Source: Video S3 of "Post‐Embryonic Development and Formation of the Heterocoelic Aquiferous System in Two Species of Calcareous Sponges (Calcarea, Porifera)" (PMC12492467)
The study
The authors collect adults of two calcareous sponges, Sycettusa hastifera and Paraleucilla magna, in Brazil, let them release their free-swimming amphiblastula larvae in the laboratory, and follow metamorphosis and juvenile development in dishes by live microscopy and fixed material. The larva has ciliated cells at its anterior pole and granular cells at its posterior pole.

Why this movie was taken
It is part of the live description of settlement in P. magna. It is a transmitted-light time-lapse of living, unstained, untreated material, with no fluorescent marker; most likely differential interference contrast (related figure panels are DIC), though the caption does not say. The view is a close-up of granular cells on the substrate. Text labels are added: one points out the granular cells on the substrate, another a swimming larva. The upper-left clock shows elapsed time, apparently h:min:s, from 00:00:00 to 01:15:12. The field of view differs between the first and last frames. No scale bar is visible in those frames; the frame interval is not stated.

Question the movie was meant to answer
How do the granular cells and the margin of the settling sponge behave on the substrate over time?

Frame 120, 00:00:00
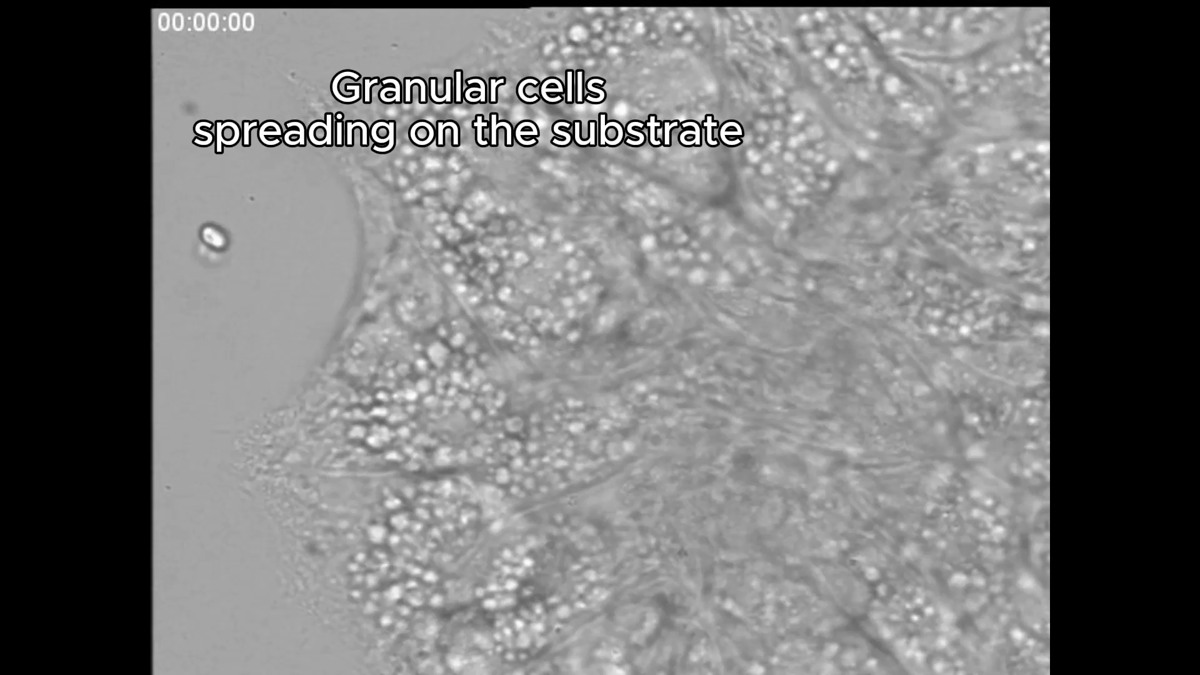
Granular cells of a newly settled *Paraleucilla magna* sponge are already flattened against the substrate, forming the thin rim of the future juvenile. The movie's title places it in the first minutes after settlement and gives inverted DIC optics, so we look up at the face the cells press to the dish. In the free-swimming amphiblastula these cells occupy the posterior pole. In other calcaronean sponges, the larva attaches by its anterior pole, the ciliated cells move inside and become largely choanocytes, and the granular cells spread over and around them to form the outer epithelium, the pinacoderm. Spreading probably depends on actin-driven protrusion, adhesion and contraction, fuelled by maternal reserves. The movie asks how these cells and their shared margin behave over about 75 minutes.

The cells remain packed with refractile inclusions, probably yolk or lipid, which gather around clearer, rounded areas that may hold nuclei. The inclusions stop short of the edge, leaving a thin lamella. At the projecting lobe, this lamella ends in a ragged fringe of fine protrusions, as expected where cells probe and grip the substrate. Beside it, the margin forms a smooth, concave arc, suggesting an edge held under tension between attached points. Fine linear features run toward the lobe and across the interior; they could be cytoskeletal bundles, membrane folds or cell borders. A single frame cannot show whether either part of the edge is advancing or retracting.

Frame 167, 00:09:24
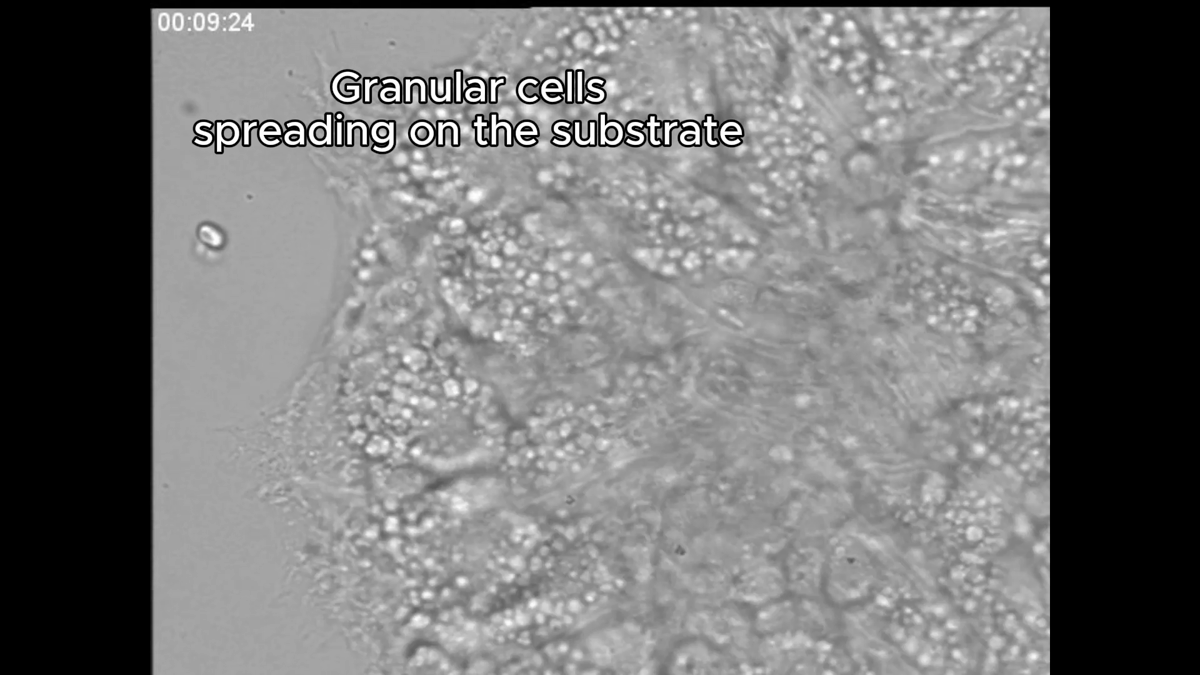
The margin is spreading unevenly: its cells extend lamella into the concave bay while the neighbouring lobe makes no clear net advance. The bay becomes shallower gradually through the whole interval, while a particle on the substrate stays almost still, so this is real advance. Actin-driven protrusion has probably overcome tension along that smooth edge. The lobe's ragged fringe changes shape but broadens rather than pushing farther out, as if its cells repeatedly probe and regrip.

Behind the bay, some inclusions now lie close to the edge where only thin lamella had been, but the large inclusions of the nearest granular cell stay in place, so here the lamella is leading and most of the cell body is not yet following. Deeper granule clusters shuffle but largely keep their places. One clear central area becomes covered by inclusions, through flow or the slight focus change at about 07:24. The interior lines also rearrange within minutes, so they are not a fixed scaffold; shifting folds, cytoskeletal bundles or cilia of internalised cells remain possible.

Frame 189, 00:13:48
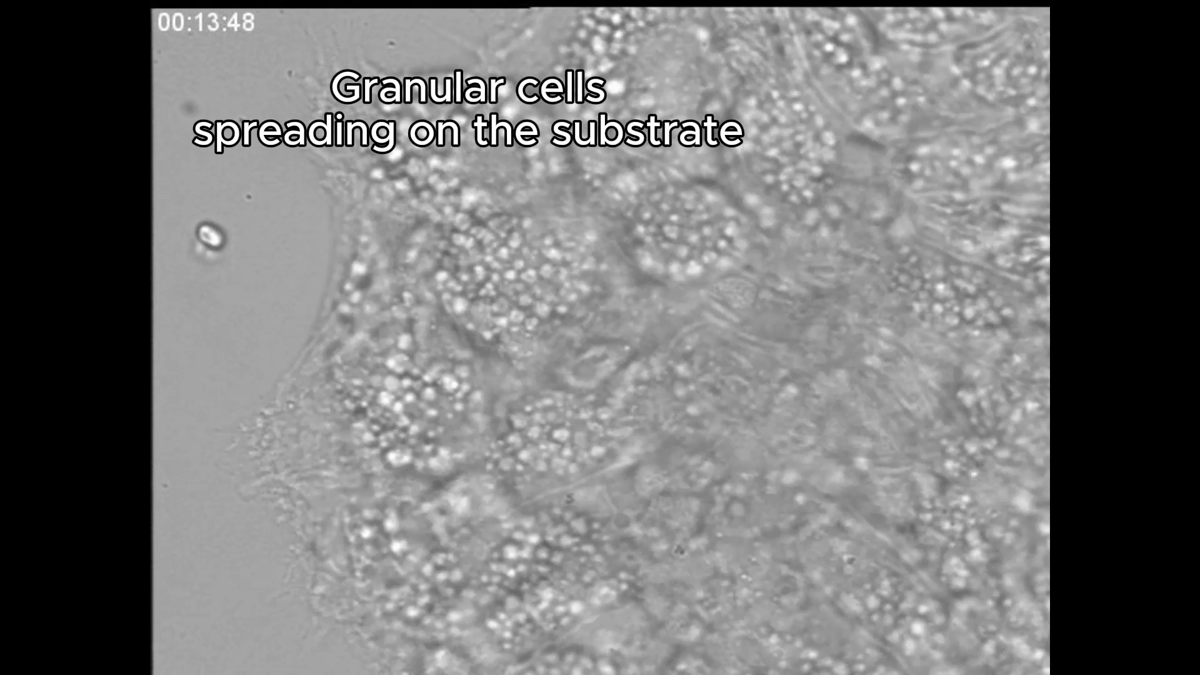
The granular cells keep extending lamella into the bay at about the same slow pace as before, while rearranging behind it. The lobe's tip makes little net advance, although its fringe keeps remodelling, so the smooth arc is gaining ground that the ragged tip is not.

Inside, the inclusions gather into more distinct, rounded groups. One group behind the bay goes from loosely scattered to a compact disc with a clear border, and the group nearest the lobe fills part of its clear area. Each group probably marks one cell body, with yolk or lipid held centrally while thin cytoplasm spreads around it; cytoskeletal tension could drive this packing. The large inclusions nearest the bay have not moved outward, so the band of thin lamella in front of them is widening. The furrow between two cells behind the lobe fades after about 10:48, perhaps as a fold flattens or the cells press together.

A pale oval outline appears late between groups, possibly a nucleus or a cell moving into view. The substrate particle stays equally sharp, arguing against a large focus shift, though cells may move vertically.

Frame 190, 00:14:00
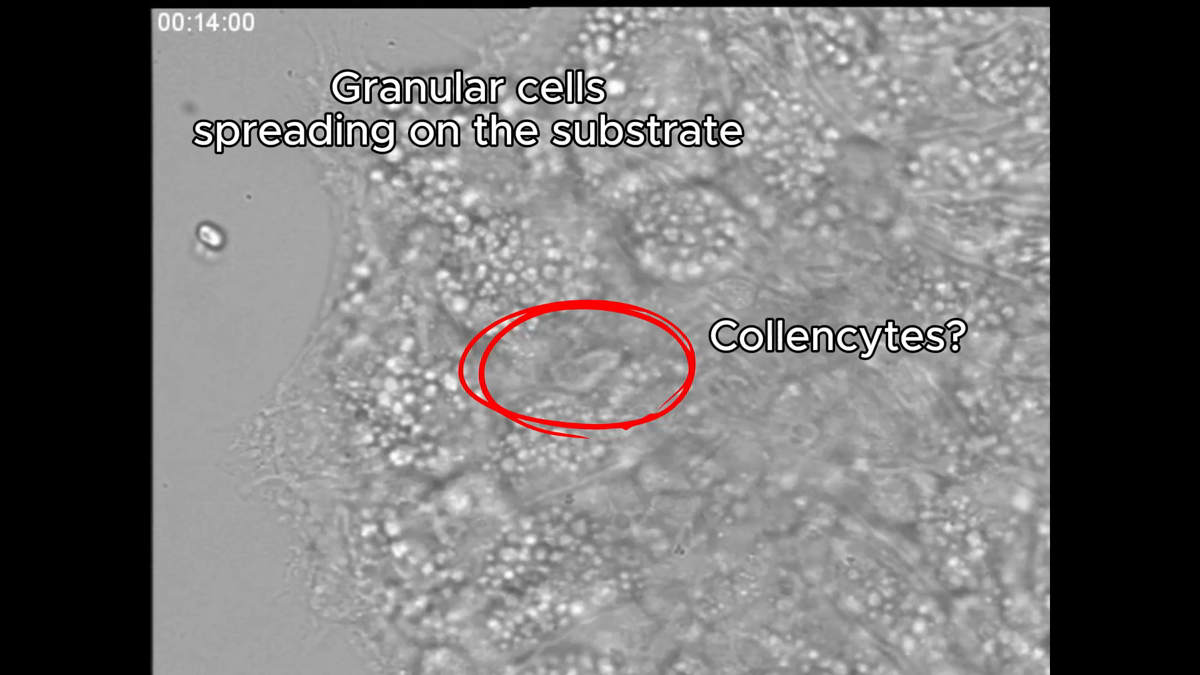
The granular cells hold their margin over these 12 seconds: neither the bay nor the lobe's fringe makes a clear net advance. The refractile group behind the bay looks looser and less distinct along its inner side, so its compact packing is probably labile, although a small vertical shift could do the same.

The authors' annotation now highlights the pale oval between the granule groups as possible collencytes. It persists with little displacement and a somewhat more irregular outline, with inclusions beside it but few within it. That favours the earlier suggestion of a separate cell, though a nucleus or a membrane fold remains possible. In other sponges, collencytes are branched or spindle-shaped cells of the mesohyl, the layer between the outer epithelium and the choanocytes, and they secrete collagen. If the identification holds, mesohyl cells are already present beneath or among the spreading granular cells, but this frame shows neither their origin nor any secretion.

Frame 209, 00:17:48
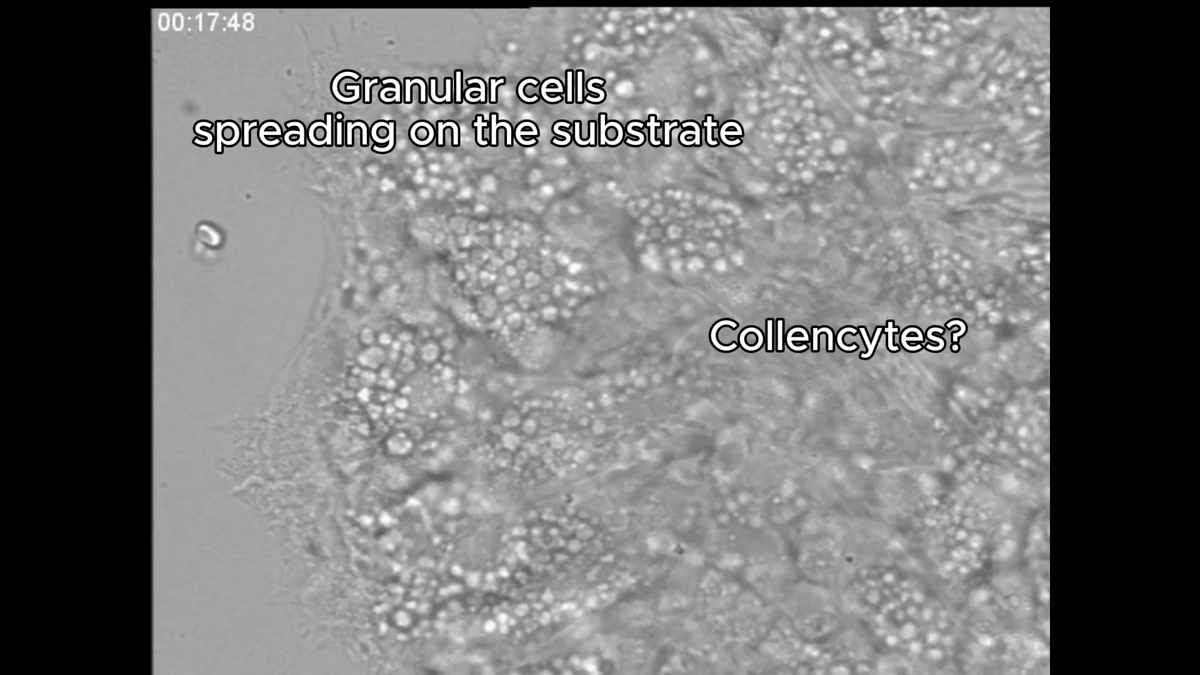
The granular cells continue to spread slowly: the lamella gains a little more of the bay, the corner beyond the bay begins to push out, and the lobe's tip now edges forward as its fringe remodels into pointed projections. Behind the bay, one cell's inclusions form a compact, sharply bounded mass by 16:36, and a clear, rounded bulge becomes visible at its inner end. Some inclusions later lie close to the bulge. It could be a cytoplasmic protrusion or bleb pushed out by cortical contraction, or a nucleus coming into view. In the cell nearest the margin, inclusions partly surround a clear area that probably holds its nucleus, and they are just starting to shift toward the bay.

The possible collencyte loses its distinct outline within about a minute, and inclusions later cross part of that region. It may have moved, changed shape or been covered, so its identity remains unresolved. Inclusions across the field sharpen at 16:36, when the substrate particle also looks different, so a focus shift probably exaggerates the apparent packing.

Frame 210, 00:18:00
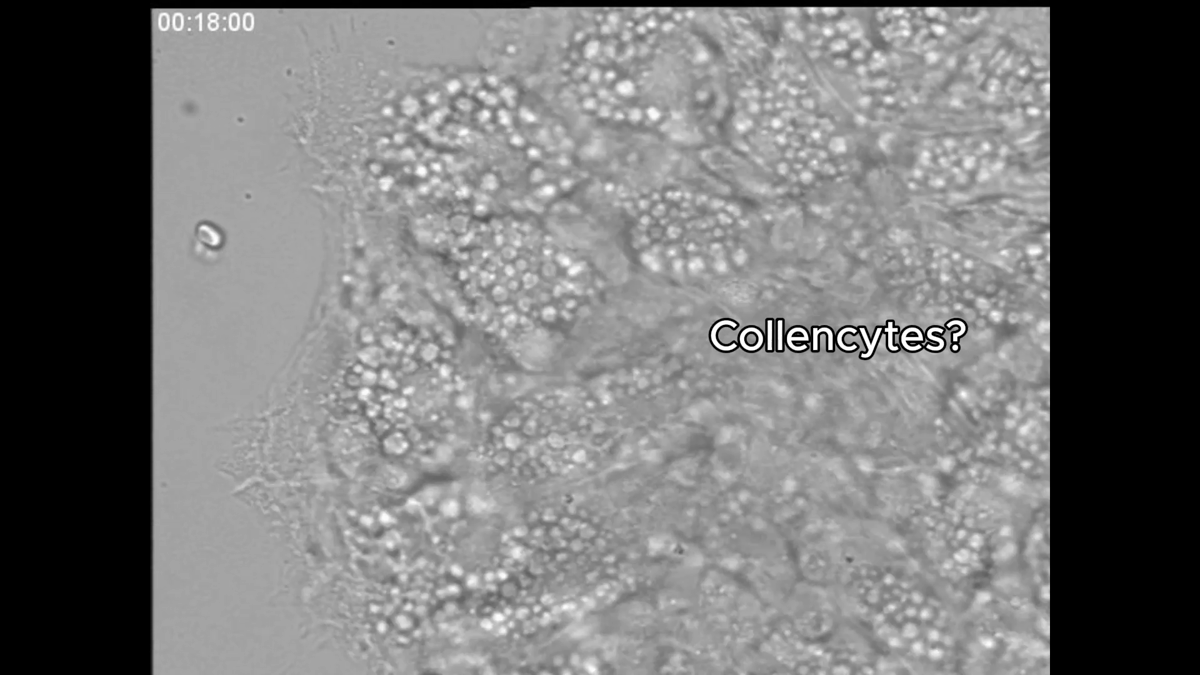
The granular cells hold their positions over these 12 seconds, with no clear net advance in the bay or at the lobe. The apparent change beside the upper part of the bay is only a granular cell uncovered as the caption disappears. Its inclusions surround a clearer centre, probably the nuclear region, as in the cell nearest the margin. Beyond them, a thin lamella ends in a ragged fringe of fine protrusions, much like that of the lobe.

The smooth bay therefore lies between two protrusive stretches of margin. This supports the earlier idea of an edge under tension between gripping sites, although neither adhesion nor force is visible directly.

The rounded, granule-free bulge behind the bay persists in place without clear growth or retraction. Blebs in other animal cells often retract within a minute or two, so its persistence since about 16:36 does not yet separate a bleb from a nucleus.

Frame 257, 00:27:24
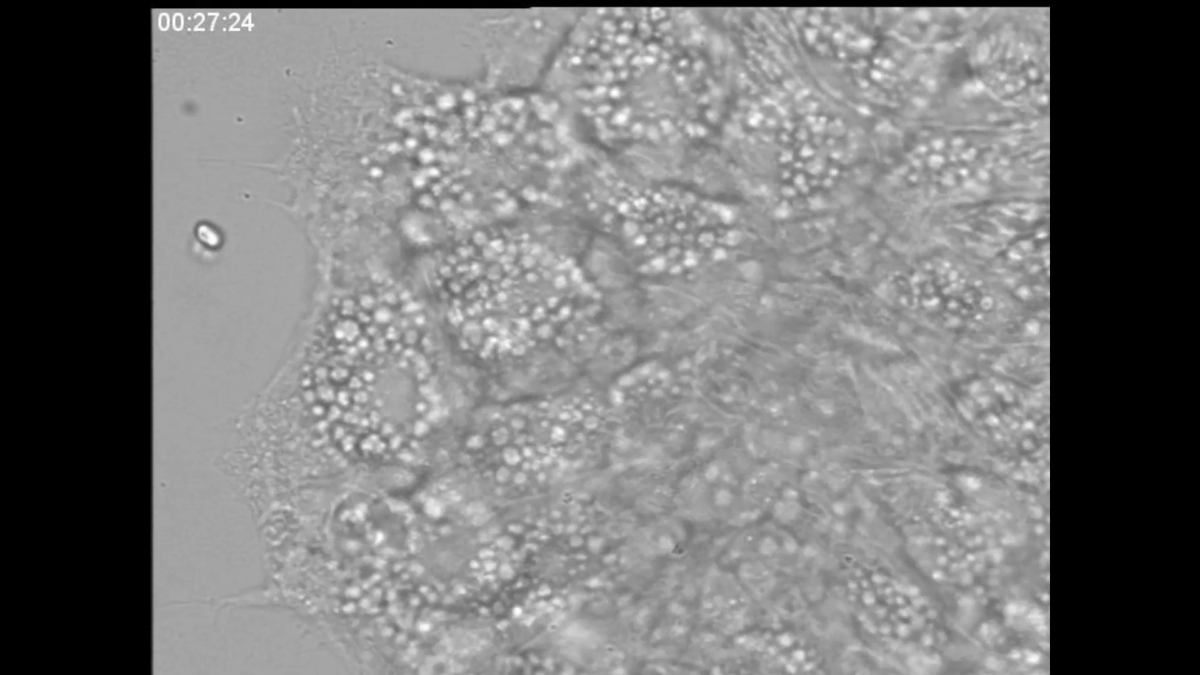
The granular cell nearest the edge now moves its body outward, closing on lamella laid down earlier: its inclusions advance by about a third of that cell's width, arranged around a clear centre that is probably its nucleus, and the thin band in front of them narrows to roughly half. Lamella first and cell body second suggests that adhesion and cortical tension pull the body forward once the edge has gripped. The margin also spreads, most at the corner beyond the bay and on the far side of the lobe, less in the bay, which keeps its slow pace, and hardly at all at the lobe's tip.

Thin, straight processes stand out from the corner from about 22:24. On the lobe's far side one grows from 22:48 as a blunt wedge of cytoplasm that pushes out along a much finer thread, reaching well beyond the fringe by 25:00. That is active extension, so it is probably a filopodium rather than a retraction fibre.

The rounded bulge behind the bay lasts past 21:12, then fades by about 24:12, while a similar one appears at that cell's opposite side, favouring transient cytoplasmic bulges over a displaced nucleus. The circled possible collencyte changes outline between 19:36 and 21:12 and cannot be followed securely.

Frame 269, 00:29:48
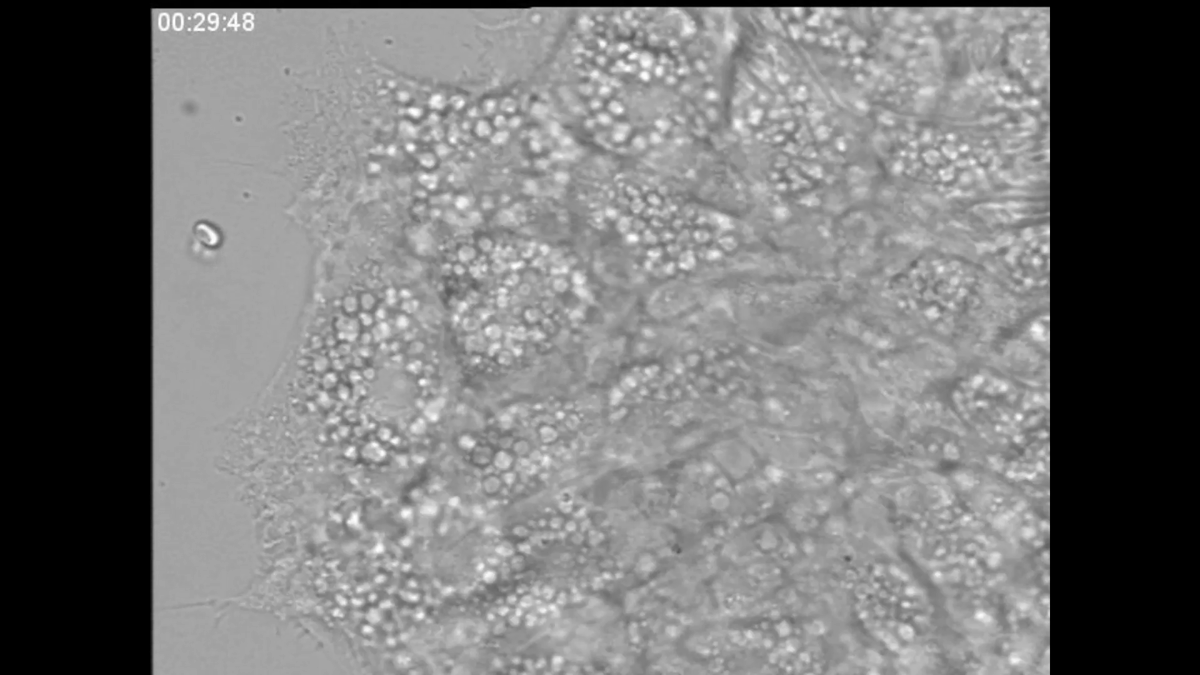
The granular cells fill in the filopodium on the lobe's far side: finely granular lamella moves into its wedge-shaped base, and large inclusions follow behind it, while the thin shaft stays out on the substrate and forks weakly partway along. An attached process thus seems to be turned into lamella from its base outward. The bay gains only a little, as expected over so short a time at its slow pace, and its upper corner sharpens into a small point. The granular cell nearest the edge keeps its clear, probably nuclear centre as some inclusions creep toward the lamella.

Between two inner granular cells, a straight dark furrow becomes distinct from about 28:12 and persists, perhaps a fold or a tightening boundary under tension. Rounded, clear bodies beside the cell behind the bay persist for a minute or more, then become indistinct, so they could be bulges or neighbouring cells.

Near the end, an elongated, granule-free outline appears where fine lines had lain. It could be a spindle-shaped mesohyl cell, but inclusions and the substrate particle change appearance together from 29:12, so a focus shift may have revealed it rather than the cell having moved in.

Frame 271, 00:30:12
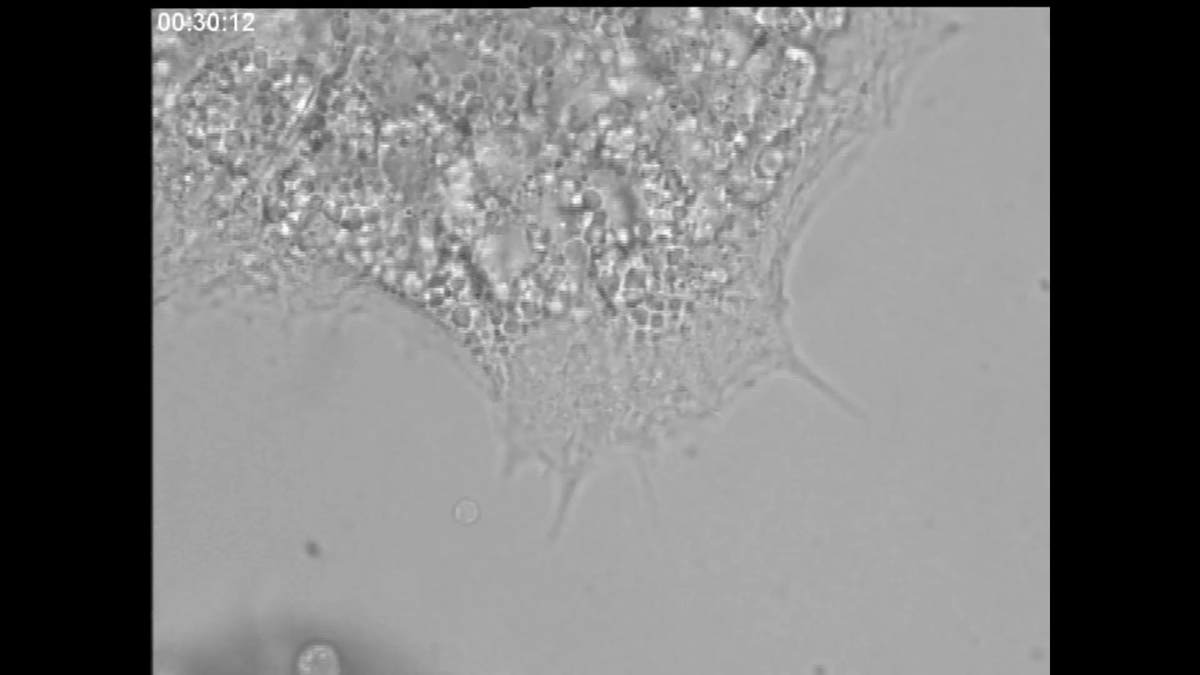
The settling sponge's margin alternates between gripping lobes and concave arcs here too, so the pattern seen earlier is not peculiar to one bay. The field has been moved along the rim in two steps, so the apparent displacement is not cell migration, and advance cannot be measured across this interval.

At this new corner, the granular cells extend a broad lamella almost free of large inclusions. Tapered processes project from its tip and from one side, the latter where the lamella meets a smooth, concave edge. Thin lines run along that edge and converge at the process's base, as would be expected if actin bundles or membrane folds carried tension between attachment points. The processes are stouter than the earlier fine ones and could be protrusions or retraction fibres.

Behind the lamella, the inclusions pack into a polygonal mosaic, probably crowded yolk or lipid bodies, although a different focal plane contributes to their dark-centred look.

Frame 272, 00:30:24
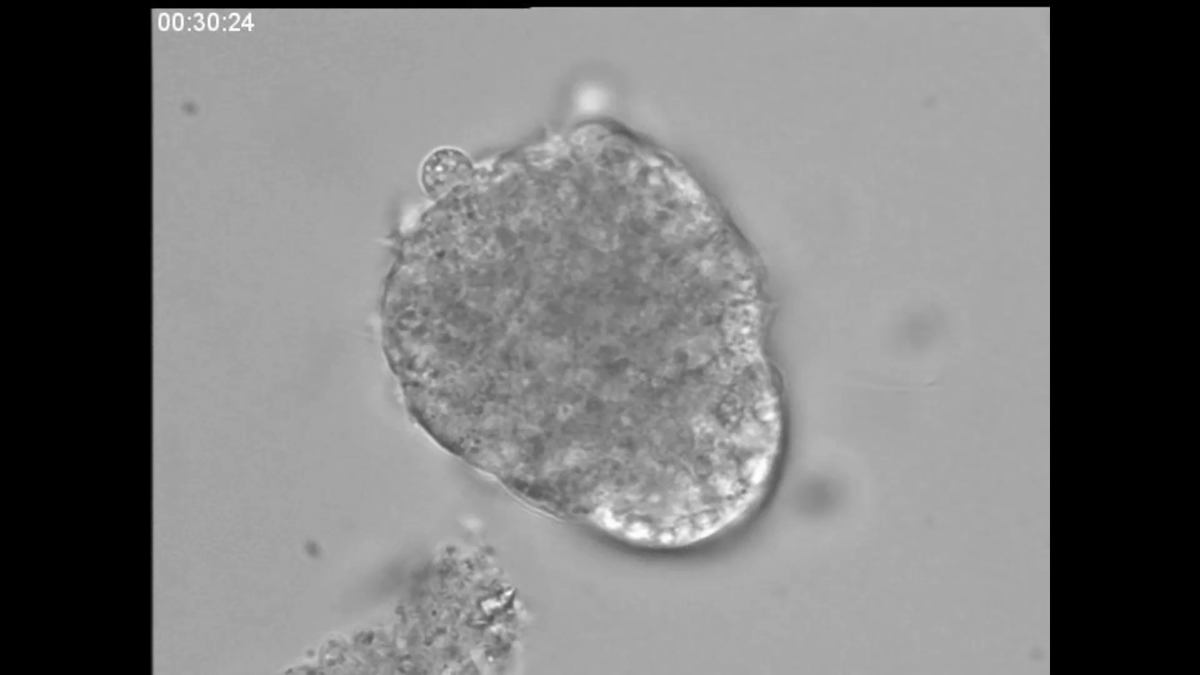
The sponge's spread margin gives way to a compact, rounded body, almost certainly another individual or stage brought into view, because spread granular cells could not round up completely and lose their lamella in 12 seconds. No behaviour can be read across this interval.

The new body is a thick, coherent mass with a mostly smooth outline and none of the broad lamella or tapered processes just seen. One end bulges beyond a shallow notch and carries refractile inclusions beneath its surface, while the larger part is finely textured. That asymmetry could reflect an amphiblastula's granular and ciliated halves, and the few hair-like projections on the opposite flank could be cilia, but neither is secure. It is therefore probably a larva or a newly settling sponge that has not yet spread. A round, granule-bearing cell sits on its surface, perhaps being shed or loosely attached, and a separate granular mass nearby may be detached cells or debris.

